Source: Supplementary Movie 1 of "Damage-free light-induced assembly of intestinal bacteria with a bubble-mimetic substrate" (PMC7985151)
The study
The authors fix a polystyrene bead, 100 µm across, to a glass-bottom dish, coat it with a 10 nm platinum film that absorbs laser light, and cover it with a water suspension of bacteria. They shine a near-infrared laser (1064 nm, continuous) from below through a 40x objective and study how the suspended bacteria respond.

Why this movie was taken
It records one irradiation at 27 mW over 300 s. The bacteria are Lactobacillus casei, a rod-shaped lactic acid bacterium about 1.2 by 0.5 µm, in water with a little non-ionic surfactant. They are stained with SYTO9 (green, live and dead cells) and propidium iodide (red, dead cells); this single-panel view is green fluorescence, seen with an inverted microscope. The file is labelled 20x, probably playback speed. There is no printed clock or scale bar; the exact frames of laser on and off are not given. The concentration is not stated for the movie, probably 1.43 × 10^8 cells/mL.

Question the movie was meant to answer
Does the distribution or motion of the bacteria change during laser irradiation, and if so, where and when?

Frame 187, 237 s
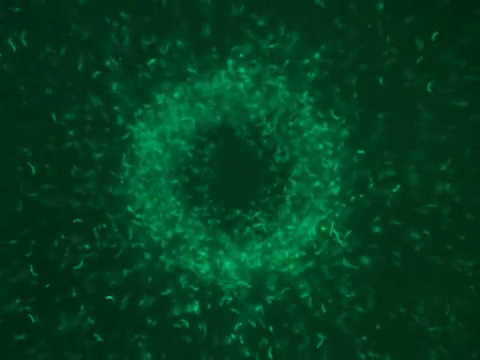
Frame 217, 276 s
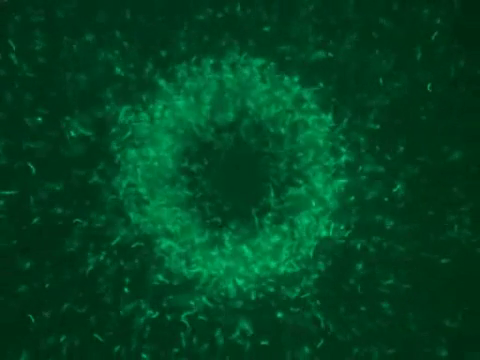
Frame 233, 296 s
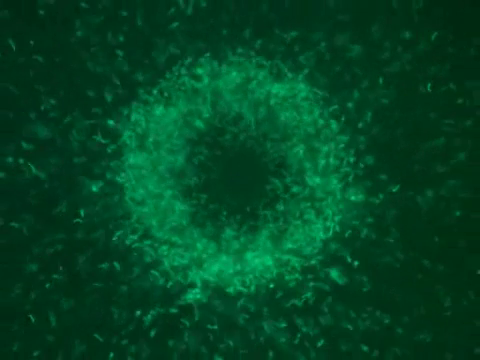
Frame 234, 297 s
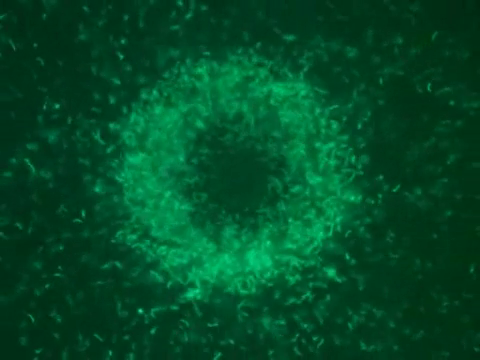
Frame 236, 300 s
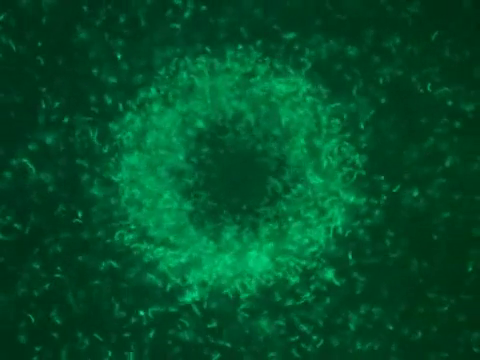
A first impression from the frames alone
The ring recoils outward on every side when the inflow collapses, while its densest patches stay put. Seen: within about 3 s of the inflow failing near 297 s, cells in the outer ring shift outward together by about 1.5 to 3 µm. Outer chains fixed on the glass and the brightest ring patches barely move. L. casei cannot swim, and Brownian motion would not move neighbours together. A passive deposit should simply stop when the flow stops, so outward motion implies stored pressure in a crowded suspension, gravity slumping of a multilayer heap, or a brief return flow of cooling water. Inference: the ring may have a flow-confined, compressed edge and a core held by settling, contact or entangled chains. Loss of a thermal lens around the bead could mimic a small radial shift and is not excluded, because the fixed reference chains lie farther out.

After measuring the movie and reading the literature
Bacterial ring spreads outward when the heating stops
In one movie, when the laser-driven inflow stops, the ring of non-swimming bacteria around the bead and the cells just outside it move outward on every side at about 0.7 µm/s until the movie ends about 2.5 s later; a heavy layer of cells slumping is the likeliest cause, but this is untested.

What cannot be tested comes first. This is one movie and one laser-off event, followed by two full frame intervals. There is no sparse-ring control, no layer height and no longer recording, so the cause stays open.

Lactobacillus casei cannot swim; its cells go where water takes them. While the laser heats the bead's cap, water creeps in along the glass and leaves cells in a ring. What does the ring do when inflow stops?

It spreads. Just before, 3 of 27 patches at 120-140 px from the bead centre moved outward; afterwards 25 of 27 and then 26 of 27 did. At 100-120 px it was 24 of 24 in both intervals. In 173 earlier frame pairs, the median at 120-160 px was never outward. Speed near the ring edge was about 0.66 µm/s, in all eight sectors. No slowing was detectable.

An optical illusion is unlikely. Displacement accumulates over two intervals, and loosely selected stuck cells at 125, 161 and 180 px stay within about 0.3 px. But strict selection found only three stuck cells, all farther out, so this control is partial. At laser-on, 6 of 7 strictly chosen stuck cells at 100-180 px stayed within 0.3 px for two frames, 3 of 7 for four.

One part of the first claim fails: dense patches are not anchored. At equal radius, bright and dim patches move alike; the inner ring just moves less.

The likeliest cause, at about 50%, is slumping of a heavy cell layer. Outflow reaches sparse cells beyond the ring but fades by about 180 px. A rough estimate gives 0.1-4 µm/s, too wide to be decisive; Brownian spreading is too slow. Motion at 80-100 px had already become slightly outward with the laser on: 0 of 61 early pairs, 32 of 33 late pairs. Against weight as a general limit, polystyrene assembly levels off with far fewer particles, and bacterial number falls above 27 mW. A cooling return flow remains a serious rival at about 30%.

The paper says only that convection stopped with the laser. All five figures were opened, as were Supplementary Figs 3-7 and 10; none shows spreading. Nearest opened paper: PMC8901786, beads released as a swarm at laser-off. What is left as new is a measured, coherent outward flow of bacteria. It is a modest finding: images taken after irradiation may show a ring that is already spreading.

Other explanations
1. Brief thermal or free-surface return flow after switch-off: about 30%. For: starts when inflow stops and carries sparse cells too. Against: leftover heat should drive inflow, and weak inflow remains beyond r 200 px (-0.2 to -0.4 px); outflow is local and shows no detectable slowing. The deciding sparse-ring test is absent.
2. Elastic recoil of compressed or entangled chains: about 10%. For: outer ring moves more than core. Against: no detectable slowing over two intervals and motion outside the crowd. Two intervals cannot exclude slow recoil.
3. Osmotic or Brownian expansion: about 4%. Estimated 0.03-0.14 µm/s against 0.66.
4. Thermal lens, focus or magnification: about 4%. Against: displacement accumulates over two intervals, loosely selected stuck cells at ring radii stay, no coherent step at laser-on. Left open slightly because strict markers under the ring were not found.
5. Thermophoresis or thermo-osmosis relaxing: about 2%. Should stop, not reverse.

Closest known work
Nearest opened: PMC8901786 (passages): silica beads gathered on laser-heated graphene oxide 'disperse back into the solution forming a swarm' as soon as the laser is off. Same: reversible release at switch-off. Left as new: coherent radial outflow of non-swimming bacteria, measured, reaching beyond the ring, after convective assembly.
PMC5662569 (passages opened): laser convection accumulates microparticles, gravity in the particle equation; no switch-off outflow found in them.
PMC7644619 (passages opened): beads and Jurkat cells moved by thermophoresis and convection; nothing on switch-off found.
Not opened, search entry only: PMC10121697 (particle-laden gravity currents); PMC11924236 (solutal buoyancy in chambers).
Source paper PMC7985151, opened in full. Ten searches at most; absence of a match is limited to the open PMC titles and abstracts.

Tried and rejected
- Duplicate or spliced frames: none near zero difference.
- Whole-field drift: 0.3 px left, fitted out, radial pattern remains.
- Tracker sign bias: reversed pairs change sign; the same measure recovers the plain inflow.
- Overlapping patches inflating counts: recounted with non-overlapping patches, same result.
- Dense patches anchored: rejected at equal radius.
- Optical shift: unlikely but only partly tested; strict pre-off marker selection gave none under the ring. Many 'markers' inside the ring in checks are false matches in dense texture and were not used.
- Scale of 1 µm/px replaced by about 0.65.
- Weight as general capacity limit: dropped because of Figs 3 and 5.
- Could not test: decay beyond two intervals, sparse ring, layer height, other powers.

